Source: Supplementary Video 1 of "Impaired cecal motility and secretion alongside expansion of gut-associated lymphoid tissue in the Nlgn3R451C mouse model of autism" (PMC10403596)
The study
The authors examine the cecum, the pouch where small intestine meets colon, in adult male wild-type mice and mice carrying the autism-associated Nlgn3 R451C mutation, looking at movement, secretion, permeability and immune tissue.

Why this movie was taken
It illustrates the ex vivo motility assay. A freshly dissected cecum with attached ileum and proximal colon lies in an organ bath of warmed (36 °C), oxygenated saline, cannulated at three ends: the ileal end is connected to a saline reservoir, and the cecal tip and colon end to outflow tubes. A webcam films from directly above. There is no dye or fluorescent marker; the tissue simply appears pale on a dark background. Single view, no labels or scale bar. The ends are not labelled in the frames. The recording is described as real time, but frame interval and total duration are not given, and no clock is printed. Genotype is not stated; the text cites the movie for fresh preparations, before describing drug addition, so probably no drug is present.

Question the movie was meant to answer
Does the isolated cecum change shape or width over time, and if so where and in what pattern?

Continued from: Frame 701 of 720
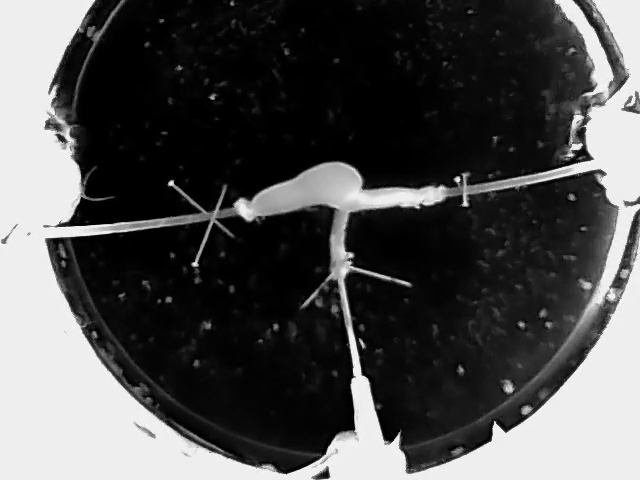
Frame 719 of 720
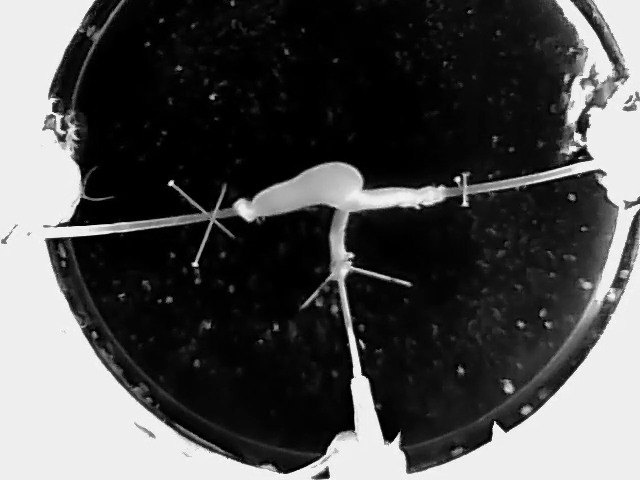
The cecum ends the recording relaxed and refilled to within a few percent of its starting size, with no visible constriction, so its circular muscle never resumes strong shortening.

Over the whole movie, the isolated cecum does change width, by contraction and release at its mid-body and base. The wall beside the junction narrows seven times at a fairly regular interval of about 46 frames, and the tip-side body usually follows some 10 to 20 frames later. The first waist runs the other way, from the tip side toward the junction. This mixture fits mixing of contents better than a consistent wave toward the colon, yet the contracting cecum also shrinks by about a fifth and later refills, so it probably expels fluid as well. The mid-body closed most tightly near frame 490, after strong basal activity had stopped, so the base probably stopped through a local loss of drive at first rather than whole-organ failure. The later silence of both sites could still reflect run-down.

One active period followed by one pause cannot show that the pattern repeats. Shape alone also cannot separate enteric neural control from pacemaker or muscle activity, and with genotype unstated, this movie cannot show an effect of Nlgn3.

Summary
The cecum mixes ileal contents using circular smooth muscle in its wall, whose excitability is set by interstitial pacemaker cells and enteric neurons. The isolated organ still contracts, so brain and spinal input are not required. It begins smooth (frame 1), then a waist travels from the tip side to mid-body by about frame 79 and deepens, with a smaller indentation at the base. From about frame 100 to 377 the wall beside the junction narrows seven times, roughly every 46 frames, and the tip-side body usually narrows 10 to 20 frames later. Clear mid-body waists form near 195, 320 and 370, and the tightest of all near 490, after strong basal contractions have stopped. Fluid is probably shuttled between compartments, because the body swells as the base narrows. Some also probably leaves: the cecum's silhouette shrinks by about a fifth by frame 323, while the presumed colon swells for a time (about 235 to 340), then narrows. From about 400 the cecum refills despite the last contraction, almost to its starting size by 719, and no contraction is seen after about 566. Low excitatory drive, strong inhibitory drive or run-down could explain this silence.

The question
The movie answers the descriptive question clearly: the isolated cecum changes shape and local width. Narrowing recurs at two places, the mid-body and the base beside the junction, against the smooth outlines of frames 1 and 719. Frames 87, 195 to 205 and 375 show both active, frames 137, 249 and 289 mainly the base, and frames 320 and 490 mainly the mid-body. The pattern is partly answered. Timing is fairly regular while activity lasts, but depth and shape vary. Most cycles run from the junction toward the tip, whereas the first waist runs toward the junction, so there is no consistent wave toward the colon. Without a time scale, frequency and speed in real units are unknown; without pressure or flow, mixing and emptying are inferred. The movie cannot show an effect of Nlgn3.

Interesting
First, the wall beside the junction keeps a regular beat that the body follows with a delay, then strong beats stop after about frame 377 while the mid-body still closes tightly near 490. This suggests a junction-side pacemaker or enteric generator, plus a mid-body site that can act alone. In rat colon, ripples start most often in the proximal colon and can spread either way, and some proximal rhythmic activity survives tetrodotoxin (PMC3618275); whether mouse cecum is similar is untested here. I am fairly sure of the rhythm and less sure of its source; width maps with calcium imaging, before and after tetrodotoxin, would test it.

Second, the outer curvature indents much more than the side facing the ileum, although that side also draws in rhythmically by a smaller amount. Muscle or innervation may differ around the wall, or the junction may restrain that side. The asymmetry is clear, its cause is not; side-view filming, wall histology and muscle-strip recordings would help.

Third, the neighbouring segments follow the cecum. The presumed ileum bends in step with the cecal wall beside it in all seven cycles, even when the base is full (frame 155), and almost stops when that wall does. The presumed colon widens slightly beside the contracting base in three early cycles (near 97, 143 and 200). Mechanical coupling or fluid transfer probably explains much of this, but shared excitation is possible; simultaneous width maps and pressure at each cannula, with the cecum attached or cut away, could separate them.

